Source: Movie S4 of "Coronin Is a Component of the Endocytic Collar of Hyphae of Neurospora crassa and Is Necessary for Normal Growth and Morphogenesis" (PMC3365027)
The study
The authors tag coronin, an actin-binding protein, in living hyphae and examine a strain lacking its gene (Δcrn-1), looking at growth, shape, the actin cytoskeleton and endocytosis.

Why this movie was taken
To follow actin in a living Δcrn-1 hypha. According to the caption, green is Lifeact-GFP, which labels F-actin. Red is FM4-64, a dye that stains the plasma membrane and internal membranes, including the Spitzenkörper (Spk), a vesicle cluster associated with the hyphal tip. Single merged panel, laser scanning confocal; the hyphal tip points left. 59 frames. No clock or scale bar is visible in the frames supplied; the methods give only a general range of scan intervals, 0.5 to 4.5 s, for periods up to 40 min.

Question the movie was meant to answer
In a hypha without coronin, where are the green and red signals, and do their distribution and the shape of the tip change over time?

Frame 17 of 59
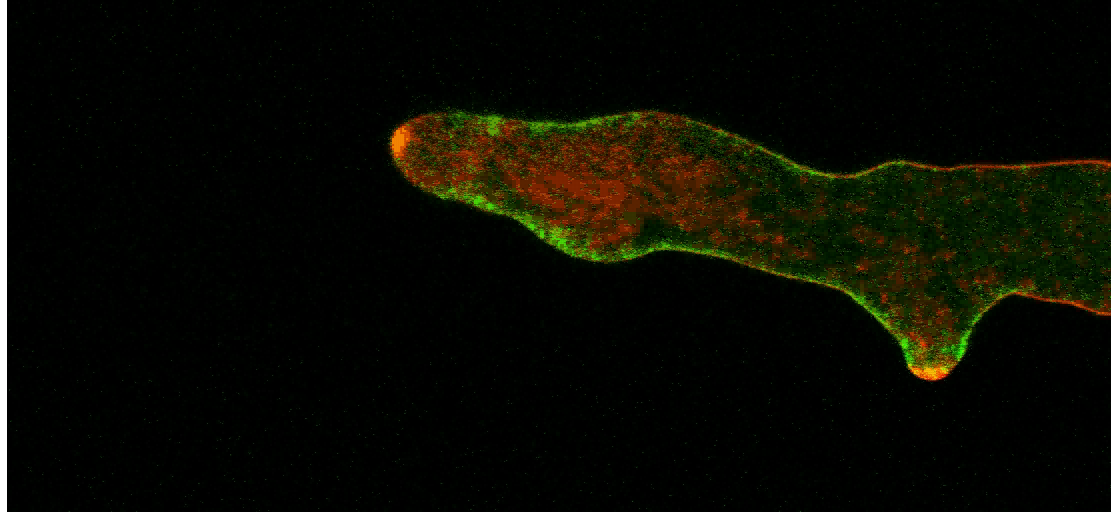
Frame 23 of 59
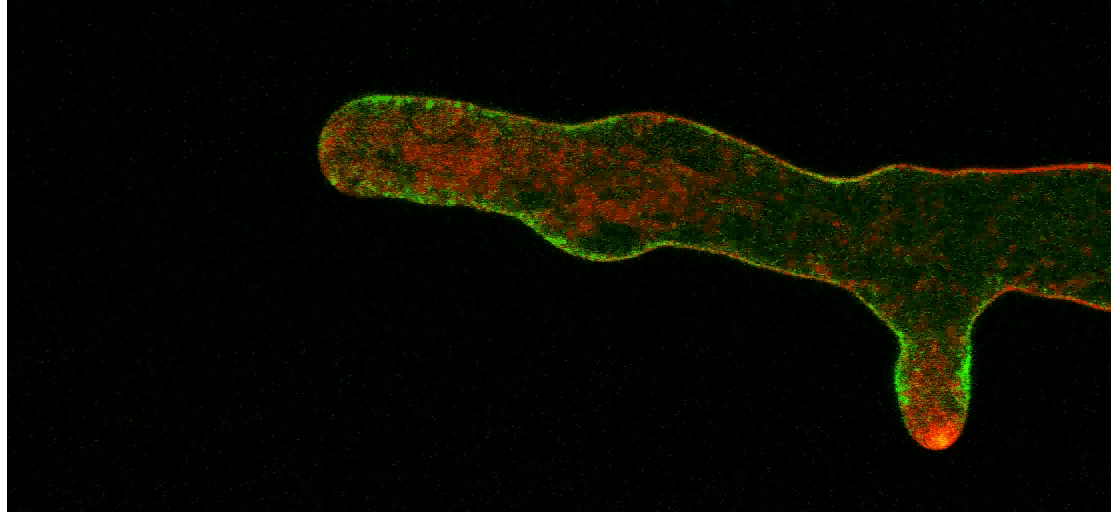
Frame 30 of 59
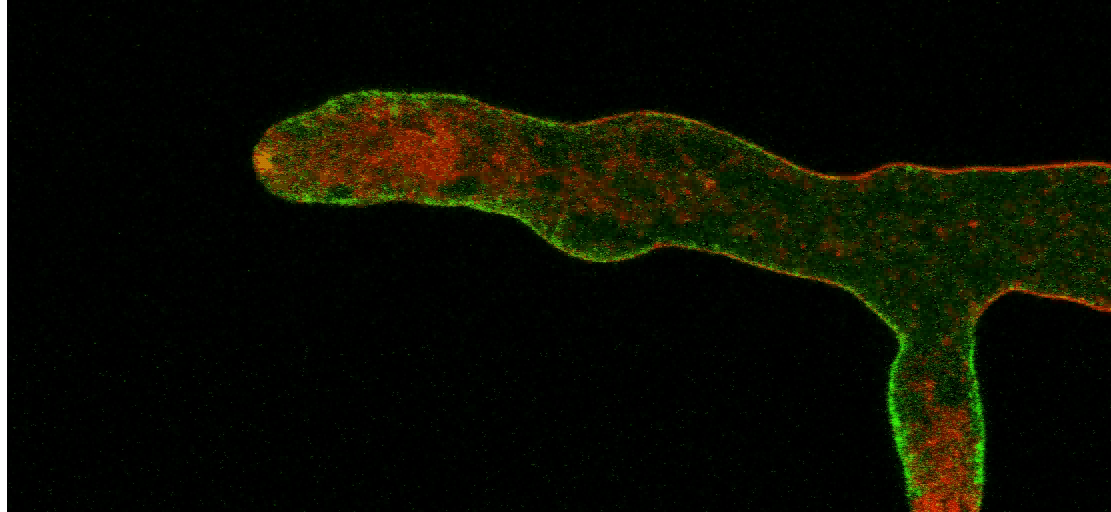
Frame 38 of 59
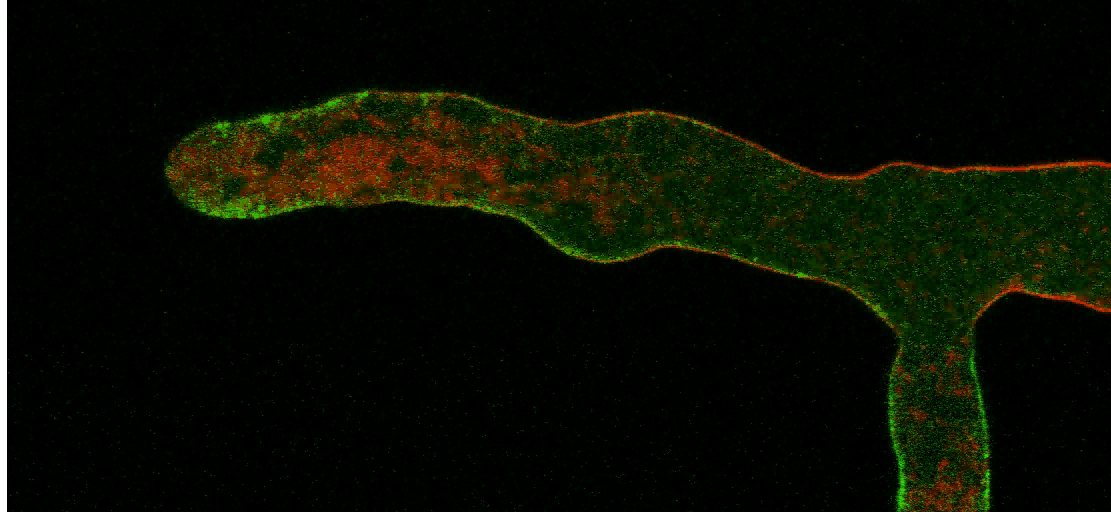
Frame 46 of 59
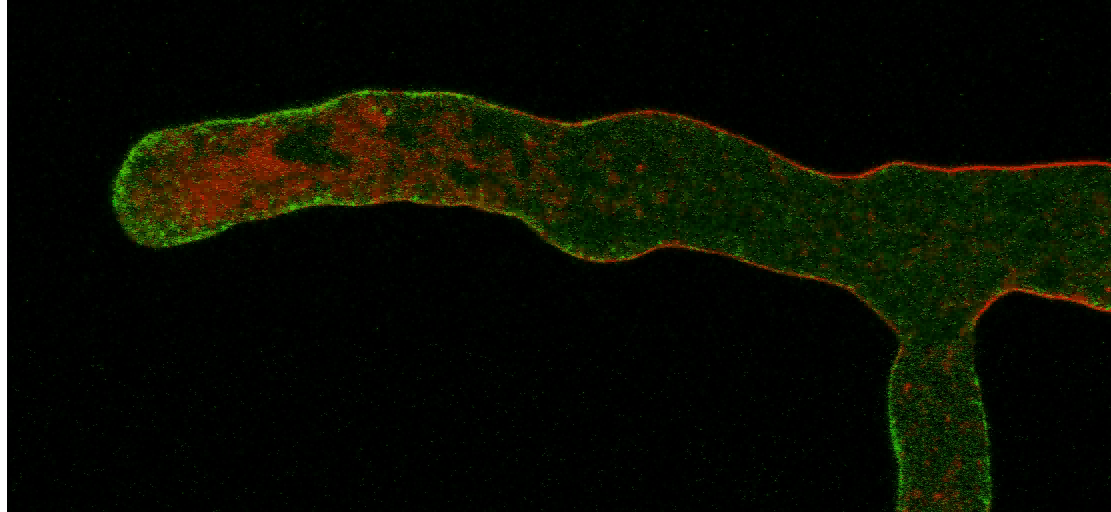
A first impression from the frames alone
A new vesicle focus tends to form where F-actin patches recently gathered and then cleared. Seen: Lifeact fills the branch crown (about frames 11-12) before the strong FM4-64 cap (14-15). On the main apex, patches gather on the branch-side shoulder (37-39) and thin, and a focus forms there (about 40). The actin cap covering the apex (45-47) opens at one corner (49-50), where FM4-64 and growth appear. Patches around the new apex (54) thin on one side, and the last focus forms on that side (55-56). Inference: a transient actin or endocytic patch domain may prime a site, for example by concentrating polarity proteins or recycled membrane, and its clearance may then permit secretion. This goes beyond the notes' reading that actin only fills in after secretion weakens. The rule is loose: the thick shoulder at frame 27 does not clearly coincide with the spot at 28-29, weak FM4-64 already lined the branch crown, and patches covering much of a small dome make some overlap likely by chance.

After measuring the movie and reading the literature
No clear sign actin patches choose growth sites
In one fungal hypha lacking coronin, actin patches often lie near the tip before a new vesicle cluster forms, but only one of six new clusters clearly followed the proposed gather-then-clear order, and the general cap-then-collar sequence is already published.

A growing Neurospora tip normally keeps secretion at its apex, in the Spitzenkorper, and endocytic actin patches in a collar behind it. Without coronin the cluster comes and goes. The first reader proposed that patches gather and clear at the place where the next cluster forms, perhaps priming it.

Part of this is seen. In one hypha, actin gathered beforehand at 4 of 6 inspected sites, but the full order of gather, clear, then focus is clear at only 1 of 6, frame 50, and weak at another, frame 55. At frame 40 actin was still high when the focus appeared. At frames 28 and 34 there was no gathering. At the branch, red was enriched in frames 8-10, before the large actin rise at 11-12, though a smaller actin rise at frame 6 came earlier still, so the order is unsettled.

The chance test is weak but informative. Seven automatic onsets gave a prior actin percentile of 0.543 against 0.503 for random angles (p = 0.31). The reader's own four sites gave p = 0.13 and 0.07. All versions lean towards the claim and none is significant. A planted 1.3-fold lead is found; a 1.15-fold one is not. More than half of apical positions meet a loose form of the rule by chance.

Other movies do not settle it. Patches and vesicles exclude each other by position in 2 of 3 measured movies, not in this one. Before a focus, patches at its site are below random angles in Movies S3 and S2, but this is mainly because the collar lies at the sides; with sites permuted the effect vanishes, and S2 then leans towards the claim (p = 0.08). One S2 episode shows the new cluster where the cap looks thinner, while the S3 side branch shows patches before foci.

The best reading, at about 65%, is that patches spread over the dome when the cluster weakens and return to a collar as it re-forms. Whether secretion moves the patches, or patches prepare the membrane, is untested: no polarity or exocyst marker was imaged. Lifeact also labels the cluster's own actin core, which confuses timing.

The source paper reports patches invading the tip on cluster loss, and its figures show the return. The nearest paper, PMC12387980, describes patches gathering at sites of coming branches, forming a cap, and becoming a collar as the cluster appears. Endocytosis resetting polarity is known in fission yeast. What would be new, local prediction of where a lost cluster returns, is not supported here.

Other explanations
1. Local patch priming (about 15%). For: gathering at 4 of 6 S4 sites; S3 side branch, where patches cover the crown in frames 3-7 and 11 and red foci follow in or at the edge of that arc at 8-9, 12-13 and 15-16 (by eye); S2 permuted test p = 0.08. Against: frames 28 and 34 have no gathering; actin does not clear first at the branch or frame 40; no significant lead in S4, S3 or S2.
2. Early green is partly the actin core of the new cluster (likely at frames 13-14, 29 and 40, about 60%). For: yellow overlap; paper and Fig. S1 show core and cluster assembling together. Against: discrete cortical patches at 37-39 and 47. Lifeact cannot separate these.
3. Single focal plane missing foci or patches (about 10% as main cause); cannot be tested here.
4. Display step or bleed-through: step precedes the main-apex events tested at 28-55; bleed-through small.

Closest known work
Nearest: PMC12387980 (opened; text and legends, figures not seen). N. crassa, fimbrin-GFP and FM4-64. Same: patches gather where a branch or tip will emerge, form a cap, then a collar as the Spitzenkorper appears; the cap is called a preparatory phase and displacement by exocytosis is proposed. Differs: first emergence rather than repeated loss and return; no angular test; no causality claimed. Left as new: only the local rule for return after loss, which is not supported here.
PMC3365027 (source, opened): patches enter the dome when the cluster is lost.
PMC11259211 (passages opened): fission yeast, endocytosis removes Pak1 so Cdc42 reactivates at that end; same logic as priming.
PMC4985162 (abstract only): budding yeast, exocytosis induces actin polymerization and endocytosis; opposite order.
PMC3697460 (passages opened): Candida model, exocyst tip and patch collar, steady state.

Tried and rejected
First branch kymograph had a wrap error at angle 0; repeated with a moved contour start. Hand-listed onsets replaced by automatic ones; both are reported. The red-first reading of S3 and S2 was dropped because the trough is broad and lag differences were not tested. The claim that FM4-64 simply precedes actin at the branch was narrowed because of the frame 6 Lifeact rise. Frame interval unknown, so lags are in frames.

